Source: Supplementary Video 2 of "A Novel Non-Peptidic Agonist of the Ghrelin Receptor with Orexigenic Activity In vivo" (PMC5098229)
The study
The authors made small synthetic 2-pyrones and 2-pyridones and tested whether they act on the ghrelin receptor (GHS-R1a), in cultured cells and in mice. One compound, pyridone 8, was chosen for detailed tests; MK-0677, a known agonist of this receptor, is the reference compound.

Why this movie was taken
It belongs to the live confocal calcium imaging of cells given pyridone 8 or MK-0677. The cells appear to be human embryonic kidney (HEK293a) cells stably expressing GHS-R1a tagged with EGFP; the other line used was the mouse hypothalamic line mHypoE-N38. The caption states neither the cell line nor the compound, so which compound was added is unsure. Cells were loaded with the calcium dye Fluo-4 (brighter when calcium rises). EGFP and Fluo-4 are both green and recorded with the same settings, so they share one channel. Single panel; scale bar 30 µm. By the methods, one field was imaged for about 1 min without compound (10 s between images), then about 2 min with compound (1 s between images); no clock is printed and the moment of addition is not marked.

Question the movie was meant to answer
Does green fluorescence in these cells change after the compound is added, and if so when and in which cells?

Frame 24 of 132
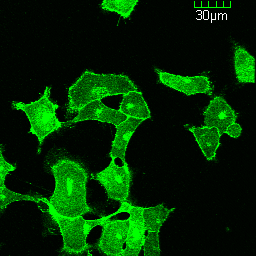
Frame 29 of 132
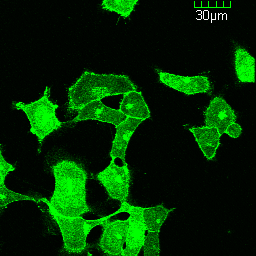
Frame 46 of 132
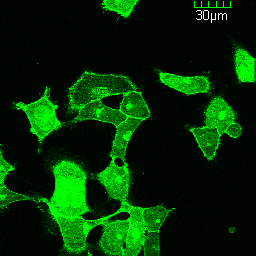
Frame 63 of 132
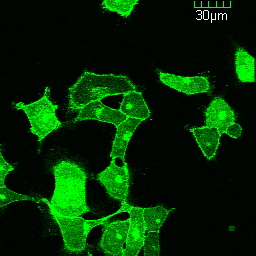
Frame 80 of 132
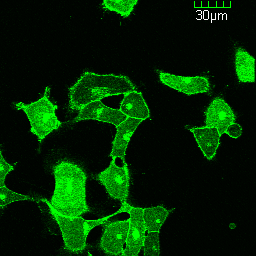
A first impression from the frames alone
A late, lasting calcium rise in one cell while its touching neighbour has an earlier, shorter one. Frames: the rounded cell keeps filling while the large top cell and triangular cell are fading, is highest near frame 58, and is still clearly above its early level at frame 132. The triangular cell is dark inside again by the late frames. Inference: the rounded cell may rely on slow calcium entry or weak pumping, or it may be answering a secondary signal such as ATP released by other cells instead of the compound itself. Focus drift cannot easily raise one cell and lower the cell beside it.

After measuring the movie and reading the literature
One cell's calcium rises slowly beside faster neighbours
After the compound was added, 15 measured responders in this field began to brighten within a few seconds of each other, but one of them filled about four times more slowly than the cell touching it and faded less, which looks like ordinary cell-to-cell variation.

This is one cell in one movie, and its cause cannot be tested here: no calcium-free, blocker, apyrase or vehicle movie exists. The cells probably carry the ghrelin receptor fused to EGFP plus the calcium dye Fluo-4, in one green channel.

The difference is real. The rounded cell climbs from about 82 to 181 grey levels, peaks at frames 57-58 and is still 143 at frame 130. The triangular cell touching it peaks at frame 32 and is back to 64 by frame 130. Among 15 responding cells or cell pieces, the rounded cell is the slowest: its 20-80% rise takes 17 frames, the other 14 take 2-7. Clipping does not explain this. The focus or cell shape did change at frames 7-8 and about 26-31, spoiling the early baseline, but from frame 31 to 59 the cell's area is steady while its brightness grows and its neighbour's falls.

Two parts of the finding need narrowing. First, the response is slow rather than late. All 15 responders cross a 3-sd threshold within frames 20-22. Against that, the rounded cell's fitted start is the latest, by about 1-3 frames, and it is last to reach 20% of its rise. A long relay delay is unlikely; a short one, or a later added input, is possible. Second, the plateau is not distinctive. The rounded cell keeps most signal at the end (0.56 of its rise; others 0.44 or less), but 74 frames after each cell's own peak the right-edge cell keeps 0.54.

Ordinary variation is the best reading. Slower risers retain more signal, with or without the rounded cell (rho 0.82 and 0.78). Against it, 17 frames is a clear gap above the next value, 7. I also withdraw one supporting point: starting brightness predicted slowness in a first test (0.78) but not in a fit-free test (0.26, p 0.35). Membrane EGFP does not predict rise time either (p 0.23), and two cells with fainter edges are fast. Slow entry, weak pumping and ATP relay remain untested.

In Video 3, 3 of 5 rising cell regions take 15-23 frames, so slow rises are not rare, but none of the 5 holds a plateau. The exact behaviour repeats in 0 of 3 movies.

Figure 5 plots only means, and Figures 2 and 4 show no single-cell calcium; the SI figures were not available. Yao 2016 (PMC5199124) already shows wide, spatially uncorrelated variation in rise, decay and final level in 1,904 ATP-stimulated cells. What is left is one example with a ghrelin-receptor agonist: a true observation of low interest.

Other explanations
1) More calcium entry or weak pumping in this cell, about 15% as the main cause: fits slow fall and plateau; untested, and the right-edge cell keeps a similar fraction with a fast rise. 2) Secondary ATP relay as the main cause, about 5%: expects a clearly later start; 3-sd onset is frame 20, but the fitted start is 1-3 frames later than in other cells, so a mixed direct plus relayed input is not excluded. 3) Focus or cell-shape change, about 4%: real steps at frames 7-8 and about 26-31 affect the baseline, but area is steady over frames 31-59 while signal climbs from 138 to 181 and the triangle falls. 4) Late local arrival of compound, under 1%: the touching triangle and small sphere half-rise at 24 and 22. 5) Receptor-EGFP internalisation, under 1%: diffuse filling of the whole cell; the perinuclear spot is partly saturated so it cannot be tested there.

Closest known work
Nearest: PMC5199124 (opened; Yao 2016). 1,904 cells given ATP; wide heterogeneity in time to half maximum, time to maximum, decay and final value; similar cells not spatially correlated; IP3-receptor response explains most variability. Same: neighbours can differ in calcium kinetics. Differs: ATP, not a ghrelin-receptor agonist. PMC5207144 (opened): HEK293 cells with tagged FFA4; decay half-time 21.5 s, 66.6 s without arrestins, 259-497 s with the phosphorylation-deficient receptor; engineered lines, not neighbours. PMC3975427 (opened at keywords): ghrelin-receptor review, nothing on this in the passage returned. PMC5830429 (abstract only): muscarinic calcium responses in individual cells. Left as new: only one example with a GHS-R1a agonist in tagged HEK-like cells.

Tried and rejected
Long late onset (rejected; a 1-3 frame lag is possible). Focus drift as main cause (rejected for frames 31-59). Saturation (rejected by percentile test). Clear wave within the cell (not seen). Membrane EGFP as sole predictor (not significant). Starting brightness or dye loading as predictor (first 0.78, then 0.26 fit-free; withdrawn). A distinctive plateau (rejected: right-edge cell 0.54 against 0.56 at matched time). Exact repeat in other movies (0 of 3). Fitted rise constants are not relied on: four other regions gave 18-24 frames from saturated or poor fits.

